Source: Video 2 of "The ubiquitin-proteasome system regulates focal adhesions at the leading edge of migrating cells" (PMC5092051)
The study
The authors scratch-wound confluent monolayers of MCF10A cells (human epithelial line), let the cells migrate into the gap in medium without EGF, and film focal adhesions, the protein assemblies that link the matrix outside the cell to actin inside. They test what Cullin 5 (Cul5), a component of a ubiquitin ligase, does to these adhesions.

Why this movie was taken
It is the Cul5 knockdown (siCul5) movie, paired with a control siRNA movie (Video 1). The cells stably express low levels of EYFP-vinculin, a focal adhesion protein, shown in greyscale; bright spots are EYFP-vinculin structures. TIRF microscopy (100× objective) shows only the ventral surface, next to the glass. Single panel; the dark area at right appears to be the cell-free wound. One frame every 2 min for 120 min, starting about 6 h after wounding. No clock or scale bar is printed; the camera pixel was 0.16 µm, but whether the file keeps that scale is not stated.

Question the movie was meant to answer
In migrating cells depleted of Cul5, where are vinculin adhesions found, and how do their size, number and persistence behave over time?

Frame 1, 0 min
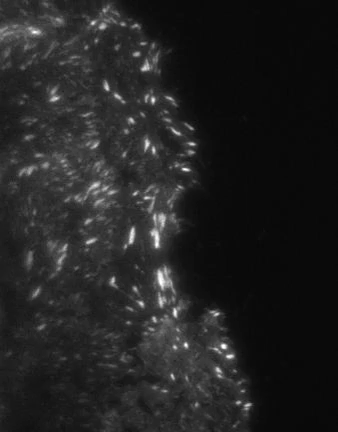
The edge cells of this epithelial sheet are gripping the matrix through many vinculin adhesions as they face the wound. In such adhesions, integrins bind matrix outside and talin inside; actomyosin pull stretches talin, exposing sites for vinculin, which strengthens the link to actin. Normally, small adhesions form under the advancing lamellipodium, and some mature under tension before disassembling, so that grip turns over as the cell moves. Cul5 ligases are known to mark certain tyrosine-phosphorylated proteins, including the adhesion scaffold Cas, for degradation. The experiment asks whether losing Cul5 disturbs where adhesions form, how large they grow and how long they last.

At this moment, the sheet's front is uneven. Two protruding lobes carry short EYFP-vinculin adhesions close to their margins, many angled toward the wound, as expected for fronts pulling on new attachments. In the concave stretch between them, larger, elongated adhesions lie roughly parallel to the edge, suggesting tension along that margin, probably from actin bundles not labelled here. The lower lobe also has diffuse vinculin and rounder spots, possibly younger adhesions. Farther back, cells hold numerous, mostly dimmer adhesions, so attachment is not confined to the front. One frame cannot reveal turnover or attribute this pattern to Cul5 loss.

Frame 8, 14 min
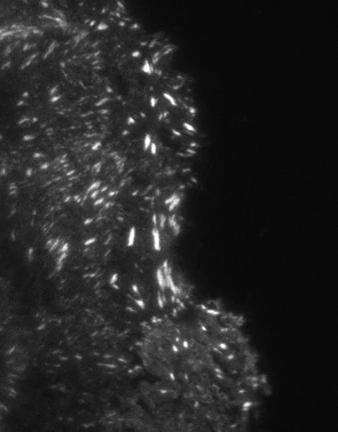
The edge cells extend new membrane while keeping much of their existing grip. The lower lobe spreads into the wound, and the upper lobe gains ground along its upper shoulder; farther down, it pushes out briefly around 8-10 min, then falls back. Many vinculin adhesions stay fixed to the substrate, so those in the lower lobe end up farther behind its margin. Its rounder spots are mostly still there after 14 min, so my suggestion that they were young is now weaker.

Turnover is selective. In the upper lobe, an angled adhesion near the margin lengthens and brightens, a central pair persists, and two adhesions farther back fade over several frames, as does one at the edge. A new bright cluster assembles where this lobe meets the concave stretch, whose elongated adhesions persist. Probably sustained actomyosin pull reinforces some sites while others lose tension or are disassembled. Adhesion disassembly therefore still occurs in these Cul5-depleted cells; whether it is slowed requires the control.

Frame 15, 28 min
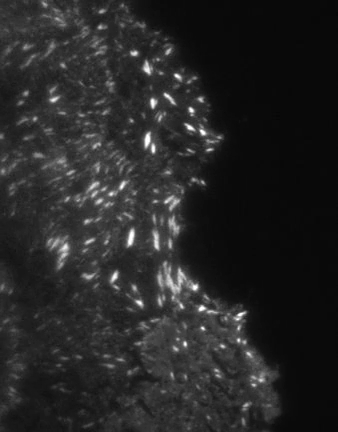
The edge cells advance in a push-then-grip sequence. At the tip of the upper lobe, a faint membrane protrusion appears by 16-20 min, and vinculin adhesions pointing into the wound occupy it by 24-28 min. The same order occurs where the concave stretch meets the lower lobe: diffuse signal spreads first, then bright adhesions assemble there. Probably branched actin drives the membrane out, integrins engage beneath it, and rearward actin pull recruits vinculin. The lower lobe's tip also spreads, but its newest membrane is still diffuse and nearly spot-free at 28 min, so here protrusion runs ahead of grip. Just below the upper lobe, a smaller protrusion extends until about 24 min, then partly withdraws, leaving spots near its edge.

Older grip largely stays in place. The upper lobe's central pair and the concave stretch's long adhesions have now lasted 28 min, though one of the long ones dims. A spot behind the pair fades, as do some of the lower lobe's round spots, and the bright cluster between the upper lobe and the concave stretch dims after about 20 min. New adhesions are thus added in front of long-lived ones while others are already being dismantled. This mixture does not say whether Cul5 loss slows or speeds turnover; the long-lived adhesions could simply be under sustained tension.

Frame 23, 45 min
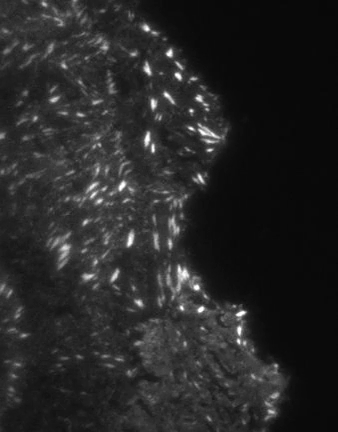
The edge cells are now strengthening their newest grip. At the upper lobe's tip, young adhesions lengthen from about 35-37 min and form long streaks converging on the tip by 45 min, as expected if rearward actomyosin pull keeps recruiting vinculin along stressed actin bundles. The lobe's shoulder moves outward and adds or brightens adhesions near its margin. The lower lobe repeats push-then-grip: membrane that was nearly spot-free at 28 min carries adhesions by about 37-39 min.

Adhesion lifetime differs by place. The upper lobe's central pair and several of the concave stretch's long adhesions have lasted 45 min almost without moving, while most of the lower lobe's interior round spots have faded. The bright cluster that had assembled by 14 min where the upper lobe meets the concave stretch has also lost most of its signal. Where the concave stretch meets the lower lobe, inner adhesions dim as outer ones brighten, moving grip toward the wound. Cul5-depleted cells can therefore build and dismantle an adhesion cluster near the margin within about half an hour. The survivors are perhaps those under steady tension, though tension is not measured here.

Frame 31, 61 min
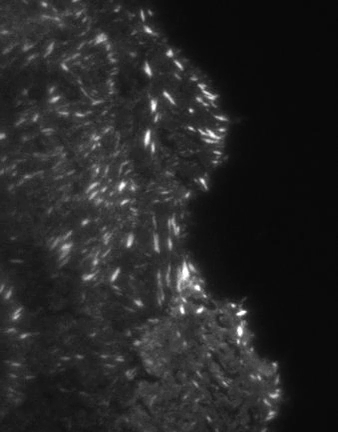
The edge cell of the upper lobe is changing a pointed front into a broader one by spreading its newest grip along the margin. Small protrusions appear beside the tip at about 51 min. Short vinculin adhesions then line both flanks by 53-61 min, while the converging streaks shorten and dim. On the shoulder, outer adhesions lengthen as a bright spot just behind the margin fades. Probably Arp2/3-driven protrusion opens new sites, and actin pull matures some of them while others lose load.

The lower lobe stalls: its thin leading membrane pulls back by about 51 min to a row of adhesions that stays, as if those anchors limit retraction.

The upper lobe's central pair has now lasted 61 min nearly in place, and many long adhesions of the concave stretch remain, although the already dim cluster where that stretch meets the upper lobe dwindles to faint streaks. So long-lived and short-lived adhesions coexist within single regions after Cul5 loss, which argues against a uniform block to disassembly. Only the control can show whether such persistence is unusual.

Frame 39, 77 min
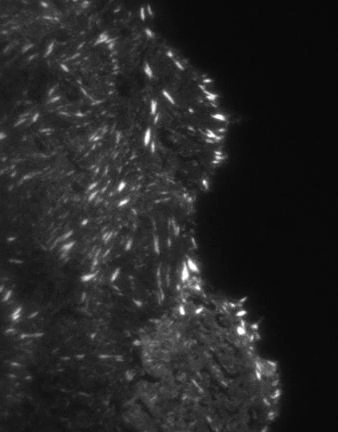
The edge cells barely advance in this interval; instead they consolidate grip near their margins. The upper lobe's front stays almost in place while a vinculin adhesion at its tip thickens and brightens, others strengthen on the lower flank, and several just behind the shoulder fade. Continued actomyosin pull on a stalled edge could enlarge adhesions this way, since protrusion is not leaving them behind.

The lower lobe partly restarts on its upper flank, away from the stalled tip: next to a large adhesion there, a small faint protrusion appears by about 67 min and carries distinct adhesions by 77 min, repeating push-then-grip. Nearer the tip, a new adhesion forms just inside the margin by about 73 min. Where the lobe meets the concave stretch, a dim outer adhesion grows to match its bright neighbour. Just above, the concave margin bulges slightly and gains a small adhesion by about 75 min.

The upper lobe's central pair has now lasted 77 min, as have some of the concave stretch's long adhesions, though others dim. After Cul5 loss, growth at the edge thus coexists with persistence and selective loss behind it.

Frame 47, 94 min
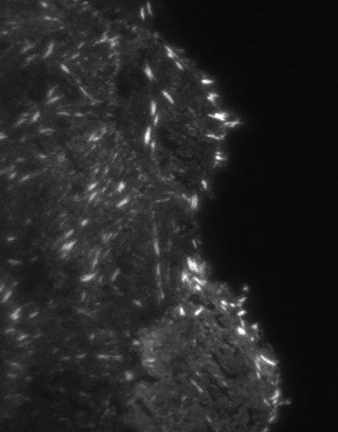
The edge cells resume small, local advances while concentrating grip in fewer, well-separated sites. At the upper lobe's tip, a faint narrow protrusion gains a distinct vinculin adhesion by about 87 min, which lengthens outward. On the neighbouring flanks, crowded adhesions thin out, while a long one strengthens on the shoulder. Probably actin bundles ending at the surviving sites keep them loaded while neighbours lose tension and disassemble.

Where the concave stretch meets the lower lobe, the inner of two bright adhesions shrinks from about 85 min, then diffuse signal spreads beyond the outer one and short streaks appear by 92-94 min, so grip is again shifting toward the wound. Nearer the lower lobe's tip, the margin pushes out slightly at about 81 min, and a spot there grows into an elongated adhesion along the edge.

In the concave stretch, the innermost long adhesion, bright since 0 min, disappears by about 87-94 min, and the outer ones fade too, while a line between them persists, as does the upper lobe's central group at 94 min. Even an adhesion that has held for over an hour can thus be dismantled after Cul5 loss, while neighbours survive, probably because local load or signalling differs.

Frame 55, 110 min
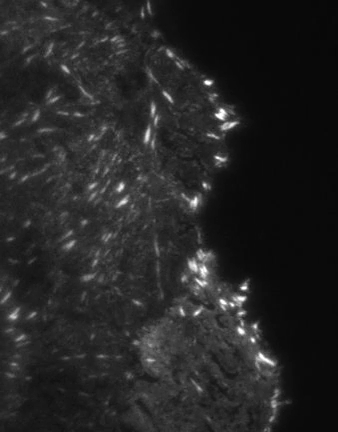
The edge cells are reinforcing grip at chosen front sites, with little net advance. Where the concave stretch meets the lower lobe, the diffuse membrane seen at 94 min fills with bright, parallel vinculin streaks by about 100-104 min, and a fresh diffuse fringe extends beyond them by 108-110 min: another push-then-grip cycle. On the lower lobe's upper shoulder, a thin protrusion appears at about 102 min and shortens again, but the adhesions at its base stay and brighten, so grip outlasts protrusion.

Consolidation continues nearby. The lower lobe's elongated margin adhesion thickens as its inner companion fades, and the upper lobe's tip adhesions thicken almost in place. Probably actin bundles are concentrating load on the survivors.

Behind the front, the long adhesion above the upper lobe's central group thins to a faint streak, while that group remains at 110 min. Cul5-depleted cells thus keep some adhesions nearly two hours while dismantling close neighbours.

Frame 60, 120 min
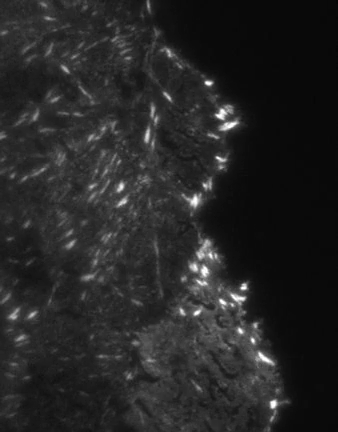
The edge cells finish with another local push-then-grip cycle and more consolidation, but little net advance. Where the concave stretch meets the lower lobe, short vinculin streaks assemble within the diffuse fringe from about 114 min, and the fringe extends along the concave margin as older bright adhesions behind it shrink. Lower on that lobe, one margin adhesion brightens strongly by 116-120 min while small neighbours fade, probably as load and vinculin concentrate at one anchor. The upper lobe's lower flank also gains parallel streaks, and its tip adhesions hold.

Behind the front, the upper lobe's central group has lasted all 120 min nearly in place, while the streak above it keeps fading. Follower cells retain many adhesions too. The control movie looks different: a few very large clusters hold its margin, and about 40-65% of margin adhesions are still at the same site an hour later, against about 15-20% here. In this pair of fields, then, Cul5 loss goes with more numerous, smaller and shorter-lived margin adhesions. Retained phosphorylated Cas is a plausible link: in fibroblasts it speeds both adhesion assembly and disassembly (PMC2956669), and blocking cullins speeds vinculin recruitment in attaching MCF10A cells (PMC10435235).

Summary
The edge cells of this Cul5-depleted sheet move by repeated push-then-grip: membrane extends, then EYFP-vinculin adhesions assemble beneath it, presumably as integrins bind matrix and actomyosin pull recruits vinculin. The lower lobe made about three quarters of its advance by 28 min; its tip then stalled, with its membrane pulling back to anchored adhesions by 51 min. The upper lobe made about half of its advance by 28 min and kept moving until about 61 min as its front broadened. From 61 to 120 min, the lobes advanced little, and most new ground came along the concave stretch and where it meets the lower lobe.

As the lobes slowed, grip was concentrated. Crowded adhesions along the upper front at 61 min became fewer, thicker ones by 94-120 min. Behind it, the upper lobe's central group stayed nearly in place for 120 min, yet most of the lower lobe's interior spots and many concave-stretch adhesions faded, including one that had stayed bright for over an hour. Vinculin adhesions were therefore turned over selectively, probably according to load or local signalling.

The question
Vinculin adhesions occur at the margin, behind it and beneath follower cells, with the brightest and thickest concentrated at the front by 94-120 min. Size increases at selected margin sites (compare 28 and 120 min). Number changes by place: the upper front loses adhesions from 61 to 94 min, while the junction of concave stretch and lower lobe gains them by 120 min. Persistence ranges from several frames to the whole movie.

Video 1 (control) gives a clear contrast. Its margin is held by a few very large clusters, some lasting throughout, with little bright vinculin farther back. Here the margin carries about 24 adhesions at a time against about 10, they are mostly smaller, and only about 15-20% are still at the same site after an hour, against about 40-65%. Bright adhesions are also more abundant behind the margin. The Cul5-depleted sheet spreads further too (its area in view grows by about 18%, against 6%). So these fields suggest faster, not slower, turnover at the front after Cul5 loss. They are one field each, and display scaling and vinculin expression may differ, so the effect needs tracking of many cells.

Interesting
1. Long adhesions in the concave stretch become thin lines by 94-120 min. They could be turning into fibrillar adhesions, or vinculin could be marking actin bundles or a cell-cell border. The change is clear, its identity uncertain. Imaging tensin, actin and E-cadherin would separate these options.

2. An angled adhesion near the upper margin at 0 min survives to 120 min, well behind the advanced front. Edge-born adhesions may thus become lasting anchors, even where most margin adhesions are short-lived. I am confident of its position but not of its molecular stability. FRAP would show whether vinculin exchanges within a stable site, and traction microscopy whether it bears load.

3. Part of the concave margin switches from edge-parallel adhesions to a protruding cluster with short streaks by 94-120 min. A contractile actin cable may have given way to protrusion, or the lower lobe's cell may be creeping along the margin, since its diffuse vinculin is continuous with the cluster. The switch is visible, both causes are guesses. Actin, myosin and membrane imaging with laser cutting could test them.

